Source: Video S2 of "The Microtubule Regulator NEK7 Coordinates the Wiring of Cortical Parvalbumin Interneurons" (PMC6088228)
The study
The authors look for genes that differ between mouse cortical interneurons and pyramidal cells during wiring, and test what one of them, the kinase NEK7, does in interneurons.

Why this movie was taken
It is one of three matched examples (control shRNA, Nek7 shRNA, and a rescue condition); this one should be the Nek7 shRNA. It shows one axonal growth cone in a primary cortical culture from Nkx2-1Cre mouse embryos, transfected at 4 days in vitro and recorded at 7. The Cre-dependent shRNA plasmid also carries mCherry, imaged before the time-lapse. Gray is EB3-YFP, which binds the plus ends of growing microtubules and appears as moving spots (comets). The red line is a tracking overlay of a comet's path, not a fluorescent signal. Confocal Z projection; stacks were taken every 2 s for 2 min, but this file has only 13 frames and no printed clock or scale bar.

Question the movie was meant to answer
How do EB3 comets move in an interneuron growth cone expressing Nek7 shRNA, compared with control?

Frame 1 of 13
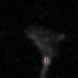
This is the tip of an interneuron's axon, where microtubules arriving through the shaft meet the actin-rich, exploratory front of the growth cone. In axons generally, microtubules point their plus ends toward the tip. They grow by adding GTP-tubulin, pause, and shrink back, and those that push into the outer growth cone help decide where the axon extends. EB3-YFP binds the freshly added stretch of lattice, so a comet reports a microtubule that is polymerising and disappears when growth stops. NEK7 is best known from dividing cells, where it helps build the spindle; the experiment asks whether a postmitotic interneuron also needs it to control plus-end growth. This cell should carry the Nek7 shRNA, though one frame cannot show knockdown or any effect of it.

At the start, the growth cone is spread into a fan with two broad lobes. One strong EB3 accumulation sits at the neck, where the shaft widens, and the tracking overlay begins there, so this is probably a growing plus end, or several close together, about to enter the cone. The fainter EB3 in the fan is probably mostly unbound protein; the brighter patches in the lobes could be other plus ends or just thicker cytoplasm. Only movement will distinguish these.

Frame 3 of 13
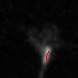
The microtubule plus end at the neck is growing forward into the base of the growth cone, as expected for an array with plus ends facing the axon tip. Its EB3 accumulation advances at each step, and the track bends slightly to one side as the neck opens out. This supports reading it as a polymerising end rather than a static knot of cytoplasm. By now the EB3 signal is stretched along the path, with a second, weaker patch trailing in the neck. That could be another plus end following the same bundle, or one longer comet, and the overlay hides part of it.

The exploratory front is remodelling too: one lobe loses its bright tip and the fan thins into faint diverging strands. The lobe patches do not move outward as comets would, so thicker cytoplasm is now likelier there. Actin-driven retraction probably explains the change. Without a known interval or scale, growth speed and any NEK7 effect cannot be judged.

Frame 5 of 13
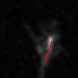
The leading microtubule keeps polymerising without a visible pause, and its plus end has passed from the neck into the middle of the fan, toward the side lobe it was already bending to. Its EB3 comet advances by nearly equal steps from frame to frame and stays bright, so fresh lattice is probably being added about as fast as older lattice matures and lets EB3 go. The neck behind it dims, although the microtubule itself probably remains there, unlabelled. The patch that trailed in the neck stays where it was and fades, so it gives no sign of a second plus end following the first; it may have been old comet lattice, or an end that stopped growing.

EB3 signal also sharpens at the base of the opposite branch, elongated along it. A fainter patch lay close to this place in frame 2, so thickened cytoplasm where the branch leaves the neck is at least as likely as a new plus end. An end that starts growing there or moves into focus remains possible, and only outward movement would show it.

That branch has meanwhile narrowed to a thin strand, while the side lobe still reaches out from the cone, though drawn lower toward the neck. The outline is therefore still being remodelled while a microtubule invades it.

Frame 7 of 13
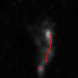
The leading microtubule is still growing at first, but its forward progress then slows. Its EB3 comet makes one more full step toward the front, then advances by about half as much and shifts sideways, away from the side lobe I had suggested as its destination. The comet is also shorter and rounder, as expected if new lattice is added more slowly, although EB3 still bright at the end argues against outright shrinkage.

That side lobe is lost in the same frame interval: its last extension, beside the neck, disappears and leaves only a bulge against the shaft side of the cone. The end therefore turns away from a flank that has just been withdrawn. Actin-driven retraction could have removed the lobe and pushed or bent the microtubule, and the faint cytoplasm ahead shifts the same way and draws closer, so the turn need not be steering by growth alone. Resistance from actin flowing rearward is a plausible cause of the slowing, but actin is not labelled.

In the shaft just behind the neck, a second compact EB3 accumulation appears and starts its own track. It is probably another plus end arriving or resuming growth, but its direction is not yet clear.

The patch in the opposite branch fades to a weak streak slightly farther out, which gives no clear support for growth there.

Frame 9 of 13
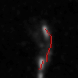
The leading microtubule paused rather than collapsed, then resumed growing on a new heading. Its EB3 comet first stays almost in place, dim and round, then lengthens and advances obliquely toward the middle of the front. A longer comet is expected when tubulin is added faster than the lattice matures. The comet's rear lies beside the older track, so the microtubule has probably also been displaced sideways; growth and bending may both contribute to the turn.

The second plus end is now clearly growing forward: its comet brightens, then moves from the shaft into the neck. A third EB3 accumulation appears farther back in the shaft and edges forward, probably another plus end following, so the shaft seems to be feeding microtubules into the cone.

Both tracked ends take a short step and then a longer one, which could reflect shared cone movement or uneven sampling. The fan fades further, while a weak spot in the opposite branch stays put, giving no sign of growth there.

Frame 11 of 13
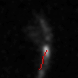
The leading microtubule is no longer seen growing, while the second continues into the base of the cone. The first makes one more step, turning back toward its earlier side, but its EB3 comet dims as it goes; then the comet vanishes and its track ends. EB3 loss within one frame interval fits the end of its growing cap. The microtubule may have paused or begun to shrink, or the end may have left focus; without labelled tubulin, these look alike. A faint strand remains along its route and reaches farther forward, probably cytoplasm in a thin protrusion, possibly with weak residual lattice binding.

The second comet stays bright, advances by fairly even steps and converges on the first one's route. The axon just behind the neck swings the same way by a good part of that sideways distance, so the approach may be mostly movement of the axon; guidance by the older microtubule or by the narrow neck is possible but not shown. The third accumulation edges forward, then stalls and fades, which weakens my suggestion of a steady supply from the shaft.

The opposite lobe is spreading again, although its weak spot at the base is gone and no comet is seen inside. The cone is therefore rebuilding its front on that side while the first run ends. One ended run cannot be attributed to NEK7 loss.

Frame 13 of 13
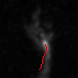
The second microtubule is still growing as the movie ends, but it slows where the neck opens into the fan. Its EB3 comet advances by little more than half its previous steps, close to its earlier pace in the shaft, and tilts toward the middle of the cone. It first dims and stretches, then becomes compact and partly regains its brightness, so the end is still adding tubulin, perhaps unevenly. The first microtubule passed this depth at full pace and slowed only well farther forward, so there is no sign of a fixed barrier here. The shaft now lies beside the older part of the track, so the axon has shifted sideways and the bend in the path is not all steering.

The first microtubule shows no renewed comet. The strand along its route shortens back toward the neck, probably a withdrawing protrusion, though a retreating microtubule bundle would look similar. Meanwhile the opposite lobe goes on refilling, a thin process extends forward, and a short side branch appears. On that side the earlier fading was therefore remodelling rather than collapse; the broad side lobe has not returned.

Both tracked ends grew tipward, unevenly. Whether NEK7 loss altered speed, run length or direction needs many comets in control and rescue cones.

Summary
In this interneuron growth cone, microtubules from the axon shaft extend their plus ends into an exploratory front, probably actin-rich, that keeps changing shape. EB3 marks an end only while it adds new lattice. Times are frame numbers, because the real interval is uncertain.

From frames 1 to 6, one plus end grew from the neck into the fan by fairly regular steps. In frames 7 and 8 it slowed and shifted sideways, just as the side lobe it had been heading for was withdrawn. It resumed on an oblique heading by frame 9. By frame 11 its comet had gone, so it had paused, begun shrinking or left focus.

A second plus end appeared in the shaft by frame 7, advanced through the neck to the base of the cone by frame 11, and was slower, but still growing, at frame 13. A weaker third accumulation stalled and faded by frame 11.

The opposite lobe thinned until about frame 6, began to refill by frame 10 and exceeded its starting brightness at frame 13, when a thin process also reached forward. The side lobe did not return. Actin probably drove this, but it was not labelled.

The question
The movie answers partly. In this presumed Nek7 shRNA cone, both tracked comets moved toward the axon tip, overlapping in time from frame 7 to 10, with no tracked run back toward the cell body. Sustained growth shows in frames 1 to 6 and, for the second end, 7 to 11. Slowing, turning and loss of the first show in frames 7 to 11, and slowing of the second in frames 11 to 13. Mostly tipward movement is also usual in other growth cones: in cultured sensory neurons 82 to 88% of comets run that way (PMC6056669).

The comparison with control is not settled. In the files that are probably the control and rescue, tracked comets also move tipward. The one in the probable control takes steps about half as long as those here, and one in the probable rescue pauses and restarts. If all three share a scale and interval, which is not shown, these examples do not show slower comets with the shRNA. One or two comets per cone cannot show a difference either way. In hippocampal axons, NEK7 depletion did not change comet number or polarity (PMC5997995), but those are other neurons. Absolute speed needs a scale and the true interval, and knockdown itself is not shown.

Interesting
1. Both plus ends slowed inside the cone, at different depths (frames 7 to 8 and 12 to 13). The first passed the second's slowing place at full pace, so a fixed barrier is unlikely. Rearward actin flow, suggested elsewhere to slow growth near the leading edge (PMC6056669), or a change in growth regulators could act. Confidence is moderate for the first slowing, low for the second and for the cause. Imaging EB3 with labelled actin, then acutely blocking myosin II or actin assembly, would test this.

2. The first end turned away from the side lobe in the same interval in which that lobe disappeared (frames 6 to 7). Retraction may have pushed or bent the microtubule, or the two may only coincide. Confidence is low for the link. The second end's approach to the first one's route (frames 9 to 11) is likewise largely accompanied by a sideways swing of the axon. Labelled tubulin, with tracks corrected for movement of axon and cone, would separate growth from displacement.

3. The opposite lobe refilled and a process extended between frames 10 and 13, with no clear comet inside. Protrusion there may not need simultaneous microtubule growth, although dim or out-of-focus ends could be missed. Confidence is low to moderate. Imaging actin, tubulin and EB3 together, with low-dose nocodazole to damp plus-end growth, would test it.

